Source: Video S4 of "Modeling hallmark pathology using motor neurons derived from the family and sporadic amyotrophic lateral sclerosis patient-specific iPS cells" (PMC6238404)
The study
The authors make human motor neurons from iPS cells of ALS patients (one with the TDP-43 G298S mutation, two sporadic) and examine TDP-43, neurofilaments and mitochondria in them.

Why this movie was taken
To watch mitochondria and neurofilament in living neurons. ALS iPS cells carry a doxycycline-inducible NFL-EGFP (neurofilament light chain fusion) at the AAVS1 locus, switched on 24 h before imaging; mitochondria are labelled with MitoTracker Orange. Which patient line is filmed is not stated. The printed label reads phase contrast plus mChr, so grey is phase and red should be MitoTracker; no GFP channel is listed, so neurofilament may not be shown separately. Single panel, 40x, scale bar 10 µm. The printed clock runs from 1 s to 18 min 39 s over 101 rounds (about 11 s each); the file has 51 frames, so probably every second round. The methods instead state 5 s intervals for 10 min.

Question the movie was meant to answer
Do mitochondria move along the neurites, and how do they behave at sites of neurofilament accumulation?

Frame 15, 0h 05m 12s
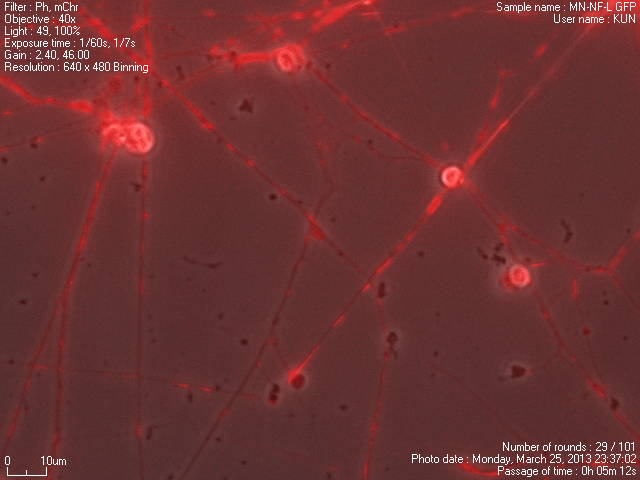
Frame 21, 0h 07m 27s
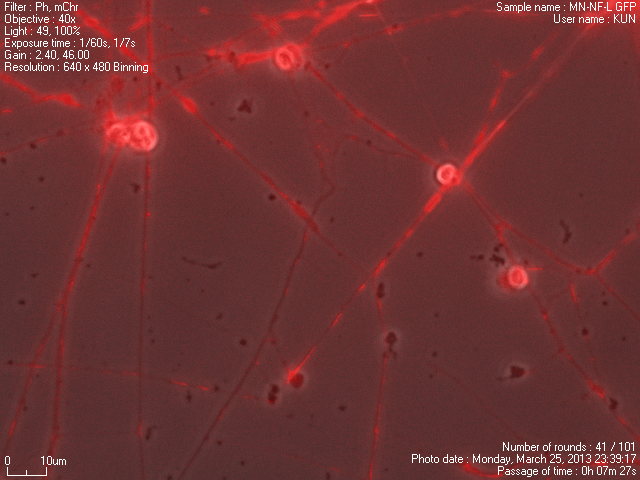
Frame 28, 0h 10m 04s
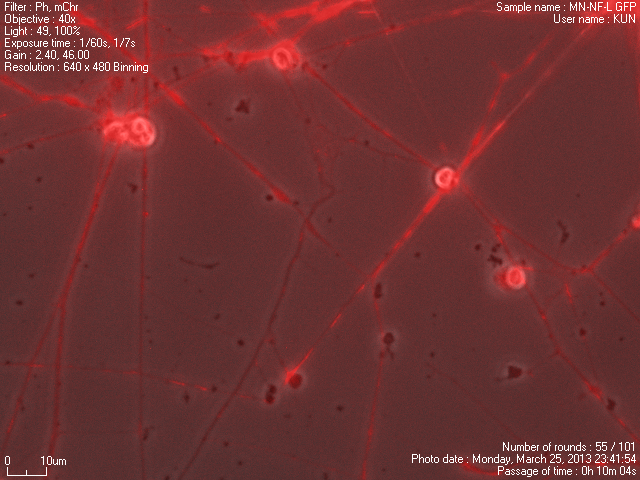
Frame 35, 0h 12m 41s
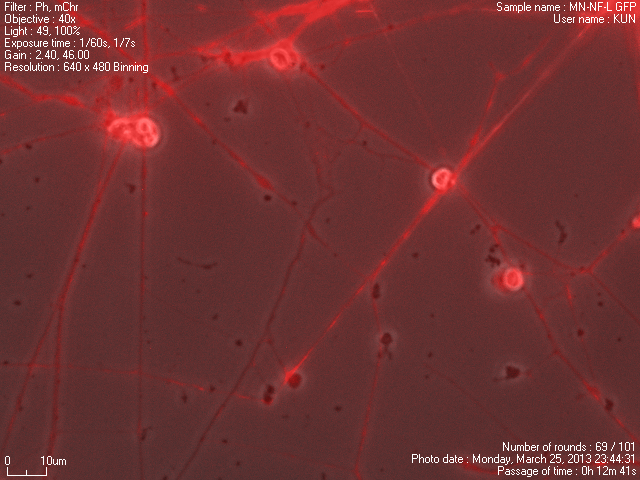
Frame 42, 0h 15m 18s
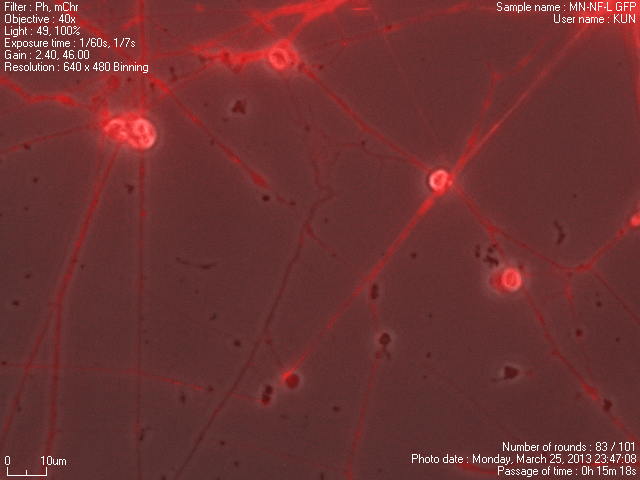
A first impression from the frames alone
Neurofilament-filled bulb slides past a nearly fixed crossing, stays fusiform and trails a thin strand. Frames: the bulb begins just beyond the crossing, passes it at about 6 min, ends about 18 µm on the other side and slows after about 12 min. It stays spindle-shaped with a fine strand behind it instead of rounding up. Notes (Video S2): the strand carries no visible NFL-EGFP. Inference: the neurofilament-filled core and its mitochondria withdraw as a plug while a membrane tube or a thin, neurofilament-free process stays anchored and loaded behind it. That differs from a whole neurite tip detaching. It also means that some neurofilament accumulations in such cultures could be collected by retraction rather than by failed transport.

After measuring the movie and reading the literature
Neurofilament-filled neurite end retracts past a crossing
In one filmed field, a human motor-neuron process whose end is swollen with neurofilament is hauled about 22 µm backwards in 19 minutes, stretching near the place where another neurite crosses it and leaving a thin thread, which looks like ordinary retraction and may be caused by the imaging light.

No membrane, actin or microtubule label, inhibitor, unlit control or second field exists here, so cause and mechanism are untested. The field holds two GFP-bright bulbs; both retract (2 of 2), but the crossing and thread concern one event.

The observation holds. After drift correction the neurofilament-filled bulb travels 22 µm. It draws level with the crossing at 6 min, ends 17 µm on the other side, and slows from 2.56 to 0.29 µm/min at about 12 min. It stays spindle-shaped, with a thin thread behind it in phase contrast.

The reading needs correcting. This is not a plug sliding inside a fixed tube: two upstream swellings and the mitochondria move with the bulb, so the whole shaft is hauled, presumably towards a soma out of view. The slide does not visibly empty neurofilament out of the distal process, which had no measurable NFL-EGFP beforehand, though sensitivity is modest. The bulb was full in frame 1 and its core is saturated, so retraction is not shown to collect neurofilament.

While the bulb lingers beyond the crossing, the shaft behind it lengthens by 10-15%. A second tracking method places this almost wholly in the last segment, and it largely reverses. At passage the crossing neurite steps up to 1.8 µm towards the pull, less with distance; control neurites and nearby debris move at most 1 px. Against a simple catch, that neurite also jumps at frames 2-3, 4-5 and 13-14, and the passage step is its largest at only 3 of 6 positions. Catch-and-slip is therefore an inference.

The distal process thins 3.5-fold, far to near, while one other neurite does not. A phase-dark, MitoTracker-positive spindle stays at the crossing, about twice as dark as the upstream shaft, without detectable GFP. It is either neurofilament-poor or part of an unlabelled neighbour. NFL-EGFP was induced for only 24 h, so newly made protein may not have reached so far.

The simplest account is neurite retraction with a trailing remnant, as in hippocampal axons (PMC4179426) and, for spontaneous actomyosin retraction, Xenopus (PMC3907036). Light damage is plausible: 3 s blue exposures, bleaching, rising red background. Motion was already under way at the start.

The paper pictures this bulb in Fig. 5c and reports neurofilament and mitochondria moving at 0.204 µm/s as disrupted transport. The bulb's fastest step is 0.074 µm/s. Figs 4, 6 and 7 show no live neurite.

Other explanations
1. A second, thinner neurite in the same bundle is uncovered as the GFP neurite retracts (about 35%; compatible with retraction, concerns only the thread). For: the remnant is thick in phase, MitoTracker-positive and GFP-free. Against: distal thinning 3.5-fold, far to near, during the event. No marker separates them.
2. Neurofilament core withdrawing as a plug inside a fixed tube (about 10%). For: a thread remains. Against: the shaft upstream moves with it; the distal process had no measurable GFP before the slide (-2.5 to 1.0, upstream shaft 21-29). Sensitivity is modest: a thin GFP neurite read only -3 to 6 there.
3. Axonal transport of an inclusion (under 5%). Against: all landmarks move together; fastest step 0.074 µm/s, paper 0.204 µm/s.
4. Free fragment gliding (under 5%). Against: continuous GFP shaft.
5. Drift or splice artefact (under 2%). Against: near-field debris range 1-2 px after registration.
6. For the crossing: stretch and jump unrelated to contact, for example release from the substrate (about 40%). For: the neurite also jumps at other times. Against: the frame 17-18 step is centred on the crossing and coincides with passage.

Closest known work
Nearest: PMC4179426 (opened). Cultured hippocampal axons retract after a cannabinoid agonist, reaching a plateau at 10-20 min, with an actin-rich retraction bulb and a thin membranous trailing remnant. Same: bulb, thin trail, time course. Differs: drug-triggered, no neurofilament, no crossing. Left as new: a neurofilament-rich bulb and the local stretch and tug at a crossing, in one event.
PMC3907036 (opened): spontaneous actomyosin-mediated axon retraction in Xenopus, rescued by blebbistatin; no neurofilament bulb.
PMC5478281 (opened): axon tension, stretch under pull, zippers, entangled vertices and network retraction; no bulb passing a crossing in the passages read.
PMC10185656 (opened): fixed neurofilament accumulations at the initial segment of ALS iPSC motor neurons; passages read show no retraction.
PMC8883324 (opened): one passage on drug-induced neurite swellings.
PMC4569278 (opened): lamprey axons with neurofilament-packed tips (abstract); retraction over weeks.

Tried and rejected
First-frame GFP area and aspect ratio (haze, saturation). Bulb GFP content as a test of collection (saturated, bleaching). Crossing tracks at rows 196-240, contaminated by the bulb; replaced by rows 256-325 with controls. Late tracking of the upstream swelling (frames 40-51), confused by other neurites. Late absence of GFP in the thread: green floor 3 with steps of about 9, expected signal only about 5, so weak. Template tracking of debris 'arc', 'd1' and 'd3' in a check is unstable (jumps of 6-10 px); the other six spots step by at most 2 px. Earlier statement that the second bulb's trail is hidden: the bulb clearly leaves the cluster, but a thread behind it is not resolved.

